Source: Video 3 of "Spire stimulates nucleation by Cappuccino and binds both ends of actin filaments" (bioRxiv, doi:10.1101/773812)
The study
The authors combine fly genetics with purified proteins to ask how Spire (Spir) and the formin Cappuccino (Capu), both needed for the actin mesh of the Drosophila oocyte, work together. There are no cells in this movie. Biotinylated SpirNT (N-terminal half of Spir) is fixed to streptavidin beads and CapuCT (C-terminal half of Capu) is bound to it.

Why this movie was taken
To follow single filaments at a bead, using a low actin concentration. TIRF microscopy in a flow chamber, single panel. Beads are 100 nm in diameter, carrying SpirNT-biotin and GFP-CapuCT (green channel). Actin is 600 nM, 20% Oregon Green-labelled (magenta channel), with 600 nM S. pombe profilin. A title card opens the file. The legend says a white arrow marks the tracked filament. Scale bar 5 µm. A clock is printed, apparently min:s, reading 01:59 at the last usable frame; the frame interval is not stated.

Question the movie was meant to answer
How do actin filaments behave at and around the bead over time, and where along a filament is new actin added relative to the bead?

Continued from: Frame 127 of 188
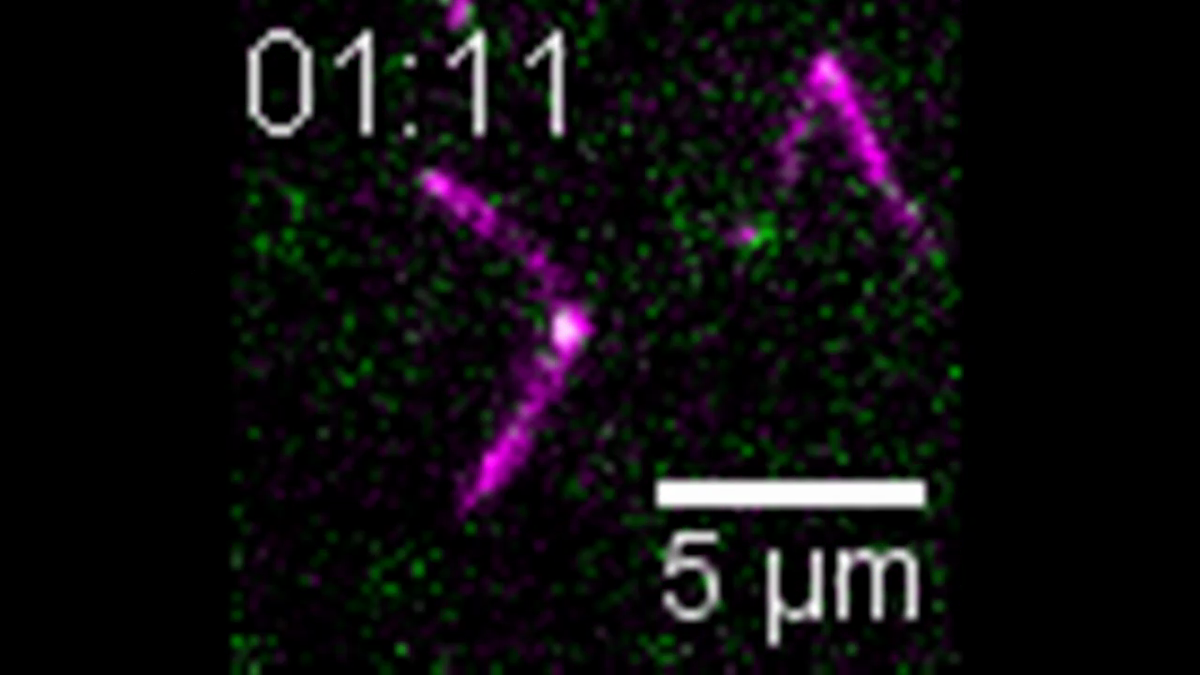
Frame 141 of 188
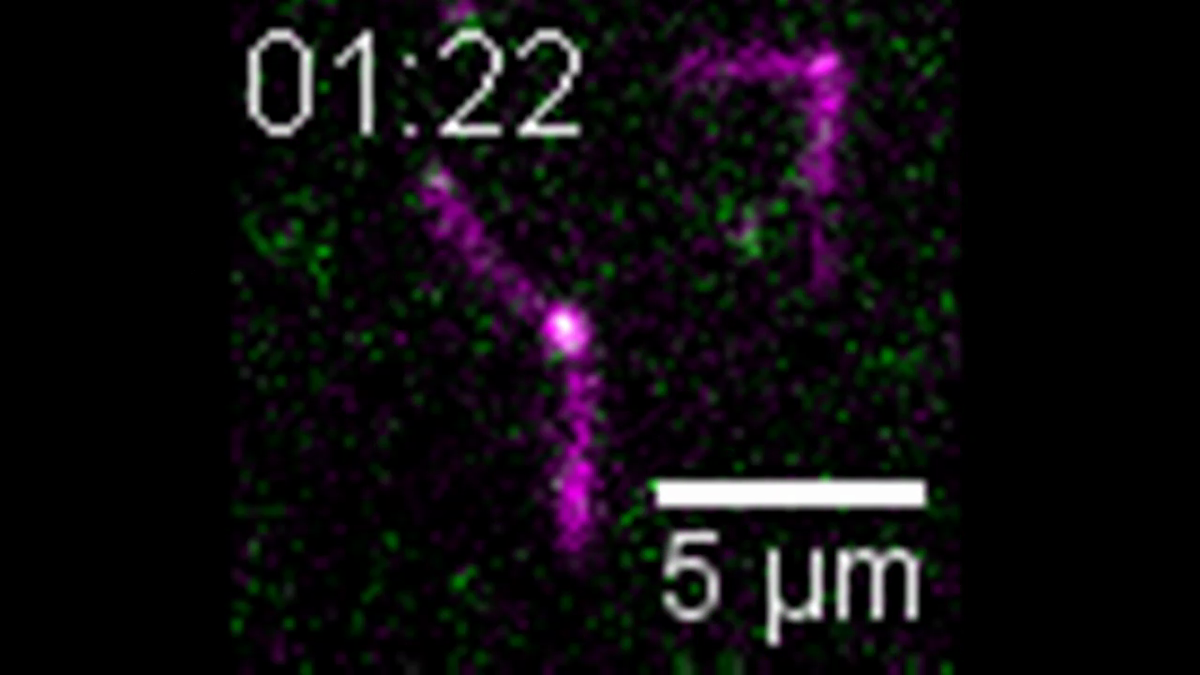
The bead-bound filament that seemed pinned at its far end stays pinned for another 11 s but shows no accumulating slack, so it has probably slowed or stopped growing. At its earlier 2 µm per minute it should have gained almost 0.4 µm and bowed by roughly 0.7 µm. Instead it flips its bow by 01:14 and is nearly straight by 01:22, unless some length is hidden out of plane.

The free partner bends sharply at 01:12, swings away by 01:14, and ends near 4.2 µm, from about 3.9 µm. Readings in between scatter from 3.7 to 4.1 µm, but the trend since 00:01 is a steady 2.4 µm per minute. Its bright outer stretch still begins about 2.0-2.2 µm from the bead in most of these frames, where it began at 00:41 when the filament was over a micron shorter. A mark that stays put while the tip advances points to addition at the far tip; brighter, less bleached actin there would fit. A constant height above the glass could mimic the step. Growth stalling only where the far tip is held agrees with far-tip addition, though a jammed bead-end formin would fit that stall too.

In the neighbouring pair, the long arm stays near 4.2 µm and crosses the separate CapuCT spot at 01:17 without capture. The short arm may have grown to 2.7 µm.

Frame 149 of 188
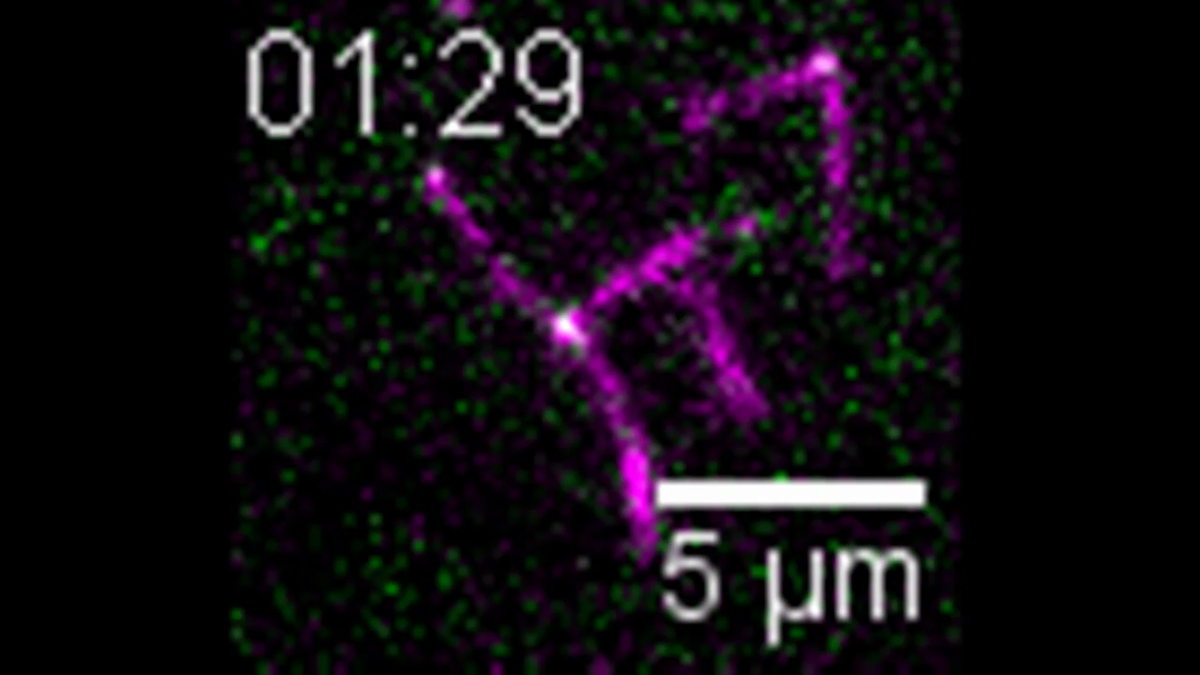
The bead keeps both original filaments, and their difference in growth is becoming clearer. The filament held at its far tip still spans about 3.6-3.7 µm with only small, reversible bows, so no slack has built up where about 0.25 µm was expected. Its free partner reaches about 4.6 µm, from roughly 4.2 µm. In these blurred, bent frames the partner's bright outer stretch seems to begin at 2.4-2.8 µm, a little farther out than its earlier 2.0-2.2 µm. This interval alone therefore does not show a fixed mark, although the shift since 00:41 is far smaller than the length gained.

A third actin filament, about 2.6 µm long, appears at the bead at 01:24 and is out of view by 01:25, and filament pieces pass elsewhere at 01:27. By 01:29 two further segments lie nearby, one reaching the bead and about 3 µm long. Growth cannot make a filament appear this fast, so these are preformed filaments drifting through the TIRF field, or a bead-bound one swinging in and out of view; the two sightings at the bead could be the same filament. The branch-like meeting of the segments is probably an overlap, since no branching factor is listed. Lasting capture is not shown.

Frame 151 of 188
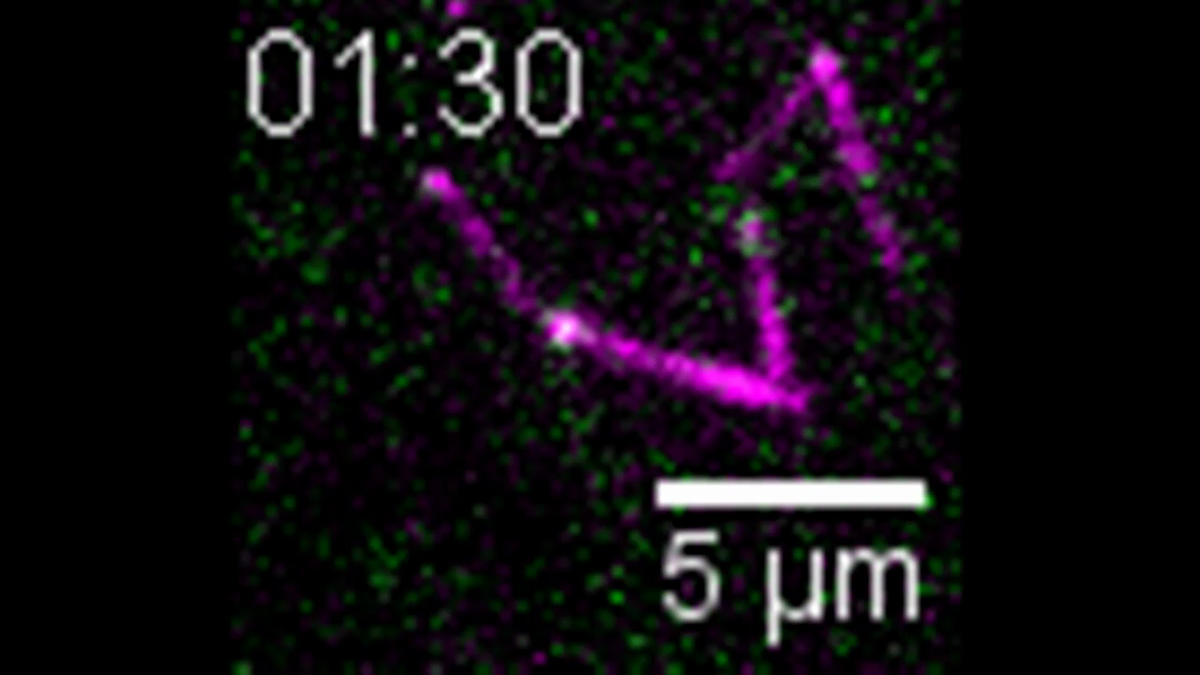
The bead keeps its two original actin filaments, while the third segment that reached it at 01:29 is no longer seen separately at 01:30. It may have left, so lasting capture is not shown. It could also lie along the free partner or above the TIRF field, since the partner's stretch near the bead has brightened by about a third, less than a full overlap would give.

A segment about 2.8 µm long now runs from the separate CapuCT spot to near the free partner's far end. It may be one of the 01:29 segments after a rapid swing, now tethered or merely passing at that spot; one frame cannot distinguish these. Its V-shaped meeting with the partner is probably another overlap.

The free partner pivots about 55° yet stays near 4.6-4.9 µm, and the held filament stays near 3.7 µm with its far tip still in place, so 1 s adds no measurable growth. The partner's bright stretch begins at about 2-2.2 µm from the bead, where it has been in most frames since 00:41. The larger distance at 01:29 was therefore probably blur rather than the mark moving outward, although a second filament lying alongside makes this frame a weak test.

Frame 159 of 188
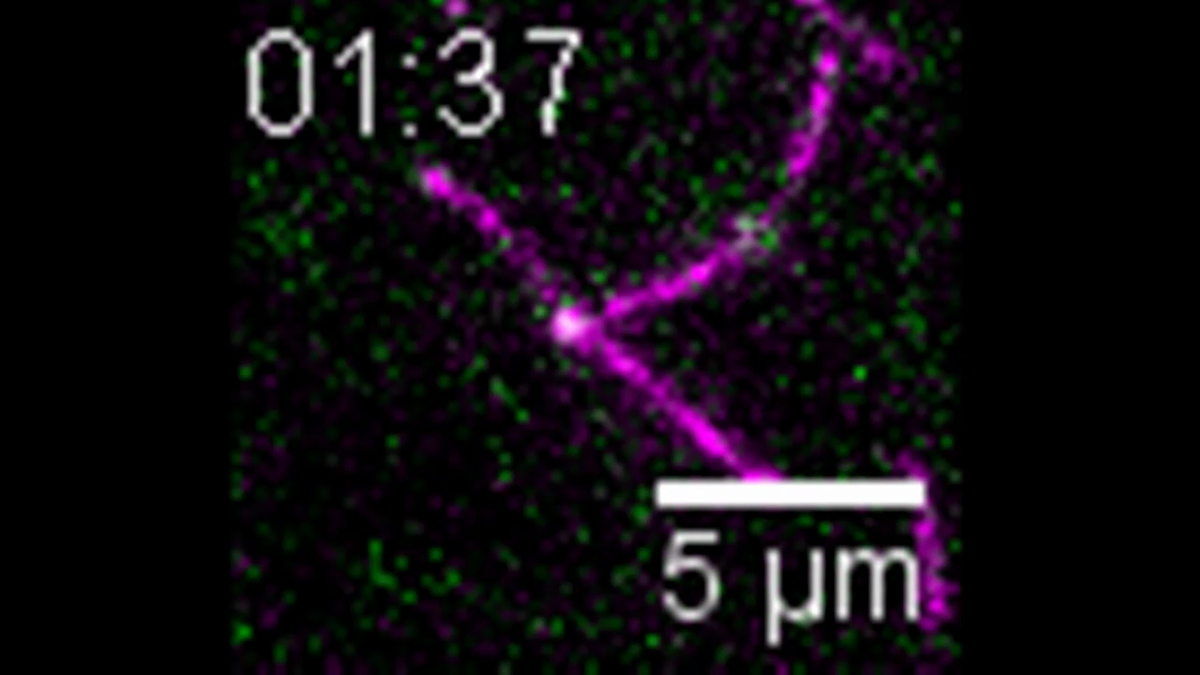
The bead keeps both original actin filaments, and the free one is still growing: it reads about 4.7-5.0 µm at 01:30 and 5.0-5.2 µm by 01:35, before its tip goes under the scale bar. The other remains pinned near 3.6-3.7 µm without accumulating slack.

At 01:37 a third actin stretch, not separately visible at 01:35, curves from the bead across the separate CapuCT spot to the neighbouring hinge, about 6.7 µm in all. Growth could not produce this in 2 s. Most likely the hinge's long arm, still about 4 µm at 01:34-01:35, and another existing filament have swung into line, though one longer filament partly outside the TIRF field is possible. Bridging by one frame is not capture.

The segment at the CapuCT spot bends away at 01:32 and is gone by 01:34, so stable tethering there is unsupported. The free filament's bright outer stretch outlasts that segment's departure, so the segment was not its cause. The step reads anywhere from 2 to 2.8 µm here, because a filament may overlap the partner, so these frames neither confirm nor refute it as a fixed mark.

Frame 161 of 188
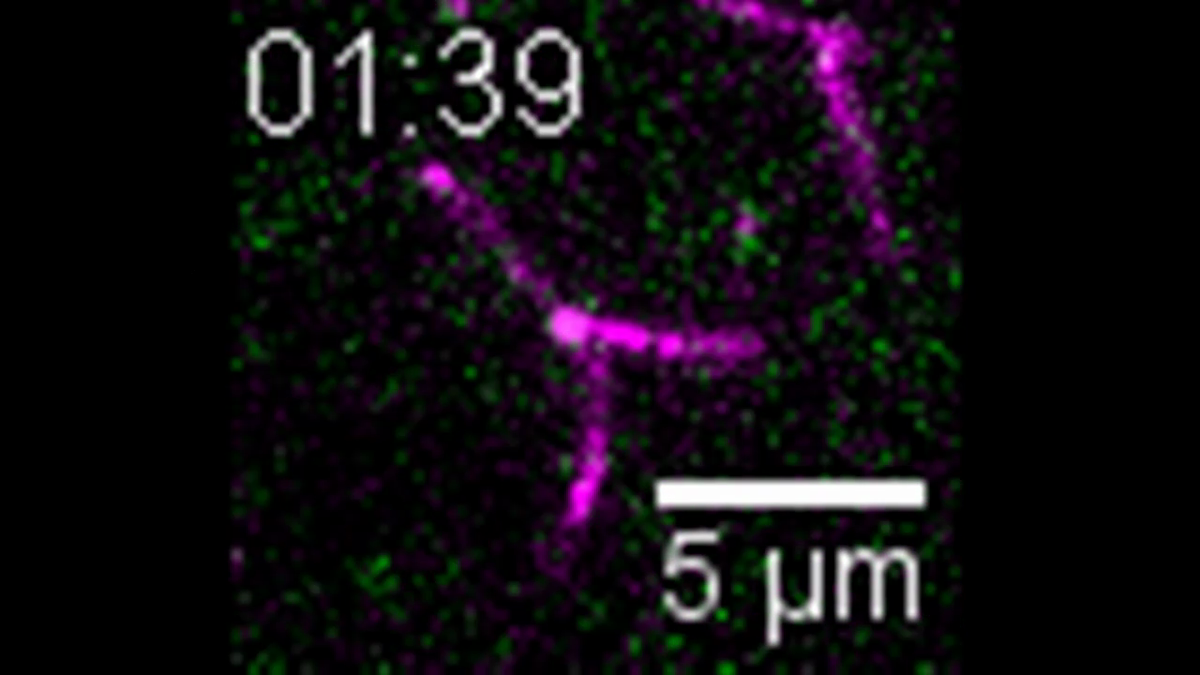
The bead now appears to hold three actin filaments. The third stretch stays attached between 01:37 and 01:39 while its far part swings about 30° away from the CapuCT spot and the neighbouring hinge, ending about 3.5 µm from the bead. The hinge's long arm is separate again at about 4.2 µm. The 6.7 µm bridge was therefore most likely these two filaments overlapping, as suggested earlier, and neither stayed on the CapuCT spot.

Growth is too slow to explain the third filament's sudden appearance. Its length does, however, continue a series of sightings at the bead: about 2.6 µm at 01:24, 3 µm at 01:29 and 3.5 µm now, roughly the rate of the other filaments. The simplest reading is one growing filament, held since at least 01:24, that was out of the TIRF field or lay along its neighbour in between. Separate preformed filaments caught by the bead remain possible, and the retained end is not shown directly.

The free partner probably pivoted about 50° to run beside the bead's other arms. It reads roughly 4.8 µm if its faint, blurred tip is included, so no growth is measurable. The other original filament stays pinned near 3.7 µm, still without accumulating slack.

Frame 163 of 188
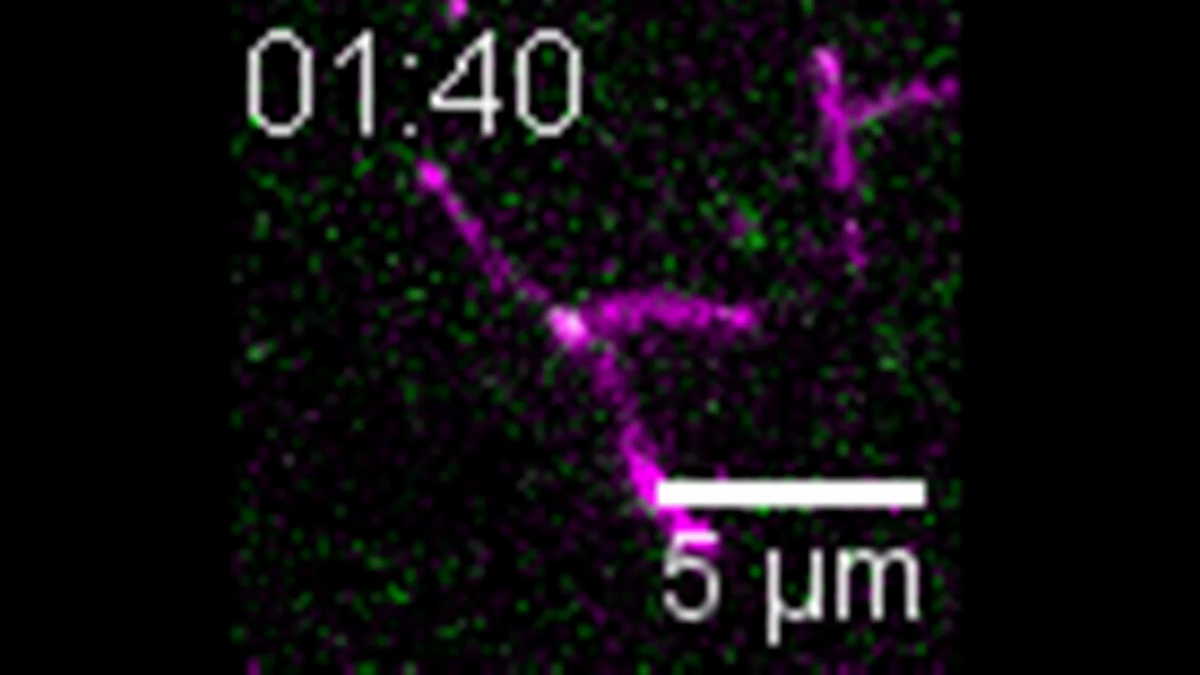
The bead keeps its third actin filament for a further second, so attachment now looks more likely than chance contact. Since 01:37 the filament has stayed on the bead at about 3.5 µm, even though its far part has swung, and it now arches slightly as a free filament can. Its brighter inner half at 01:39 has evened out by 01:40. That is too fast for any difference in actin age, so changing height in the TIRF field or a passing overlap is likelier.

The free partner differs: its outer stretch is brighter again at 01:40, beginning roughly 2.1-2.5 µm from the bead. The third filament, held by the same bead, has no dim stretch of that kind, so lifting of every filament near the bead is not a good explanation for the partner's step. That partner swings about 30° and reads at least 4.7 µm, with its tip hidden by the scale label. The pinned filament stays near 3.7-3.8 µm with a small bow. Neither shows measurable growth in 1 s.

At the neighbouring hinge, the short arm has probably folded onto the long one, doubling the signal over about 2.4 µm. A newly visible segment meets them like a branch, but with no branching factor listed, a crossing filament is more plausible.

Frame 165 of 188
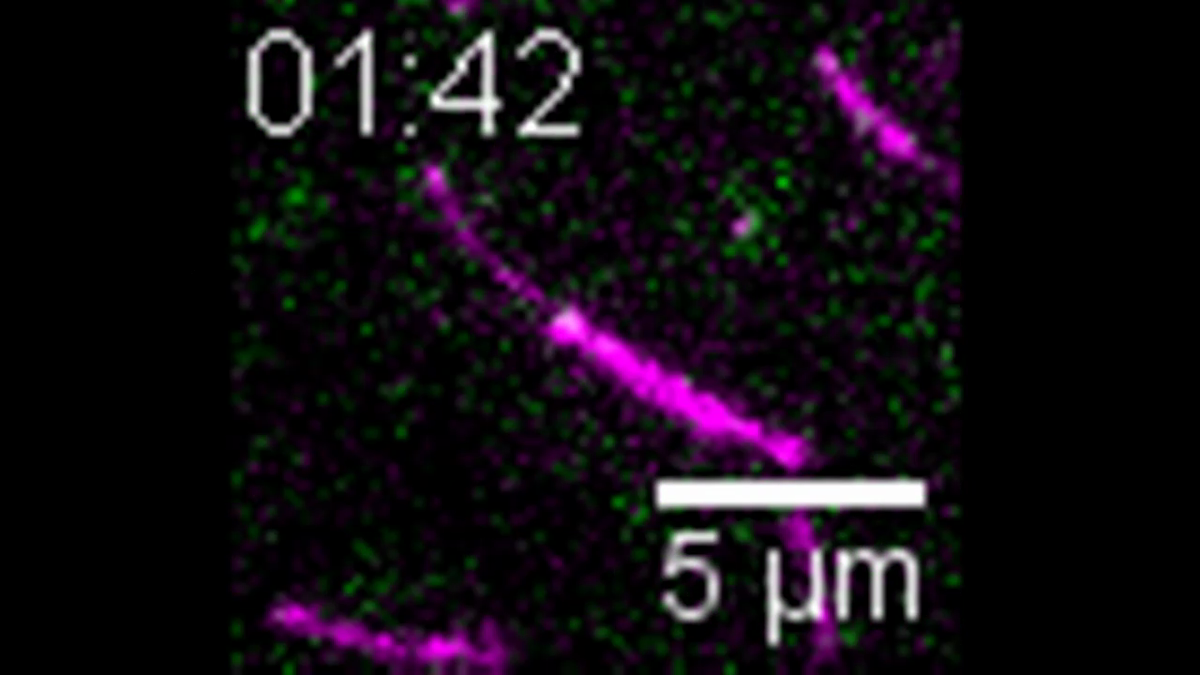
The bead still holds all three actin filaments, and the two free ones have swung about 30° toward each other until they lie together. Their shared signal is strong for about 3.5 µm from the bead, matching the third filament's length, then thins to a tip near 4.9 µm, close to the longer partner's expected reach. This step supports overlap of two separate filaments and rules out sudden new actin. Capu can bundle filaments in other work, but only lasting alignment would suggest bundling here. The third filament's attachment has now survived 5 s and another swing, so chance contact is less likely.

The pinned filament, still about 3.7 µm, bows slightly more, but that needs under 0.1 µm of slack, within thermal bending. The hinged pair pivots together, still folded over about 2.3 µm, and the branch-like segment is gone, supporting a crossing. Actin stretches appearing near the field's lower margin, one about 4.3 µm long, are probably preformed filaments entering the TIRF field. With the two free filaments overlapping, this frame adds nothing about where they grow.

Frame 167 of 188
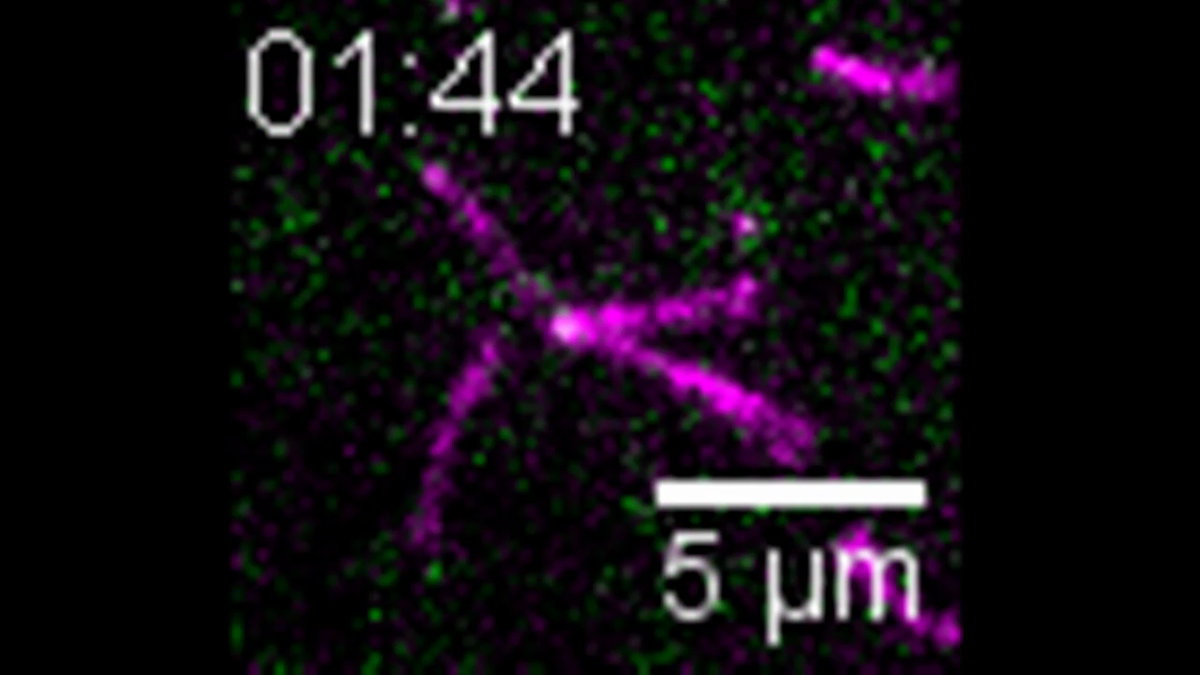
The bead still holds three actin filaments, and the two that overlapped at 01:42 have parted into a V of roughly 40°. They are about 3.5 and 4.9-5.1 µm long, as expected for two separate filaments. Their alignment lasted only a couple of seconds, which argues against stable bundling by Capu here. The third filament has now stayed attached for 7 s through several swings, so chance contact is unlikely, though its retained end is not shown directly.

The longer partner's outer part is again brighter than its inner part, so overlap with the third filament did not create that contrast. The bright stretch begins about 2.1-2.3 µm from the bead, where it began at 00:41 when the filament was some 2 µm shorter. With most of that growth now beyond the step, addition at the far tip is the better reading; the outward readings around 01:24-01:35 were made while the filament was blurred or overlapped. The pinned filament stays near 3.8 µm, and no growth is measurable in 2 s.

A further actin segment, about 3.9 µm long, now lies beside the bead but ends more than 1 µm short of it. It is probably a preformed filament drifting in, perhaps the one last seen near the lower margin.

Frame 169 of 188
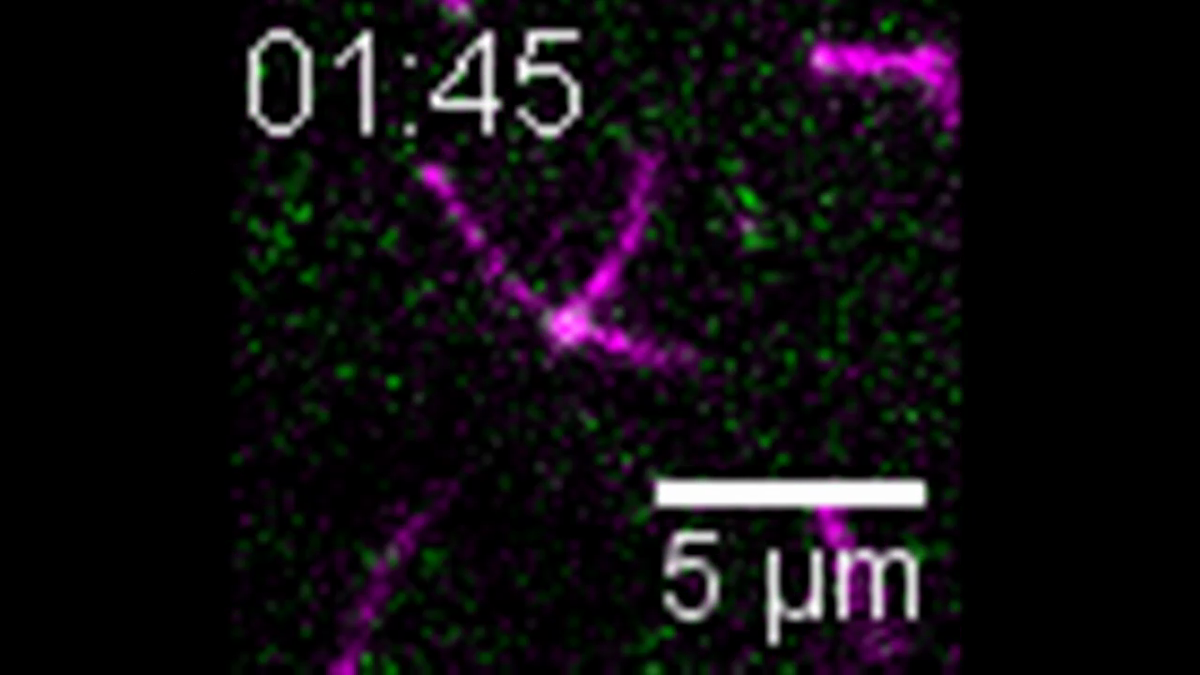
The bead still holds three actin arms, but one visible arm has dropped from about 4.9 to 2.5 µm in 1 s. Depolymerization cannot remove 2.4 µm that fast. The arm fades gradually outward, so its outer part has probably tilted out of the TIRF field. Breakage is possible, but no matching fragment lies nearby, and one frame cannot exclude it.

Another arm now points about 50° away from where the third filament lay, still bound at its base and about 3.5 µm long, which fits that filament pivoting on its tether. The two free arms could instead have exchanged places, with part of the longer one hidden, so their identities are less secure than before. The pinned filament stays near 3.8 µm with its far tip in place. No growth is measurable.

The extra filament beside the bead has moved more than 2 µm away toward the field's edge, supporting a drifting filament that was never captured. Proximity to the bead is therefore not enough for capture.

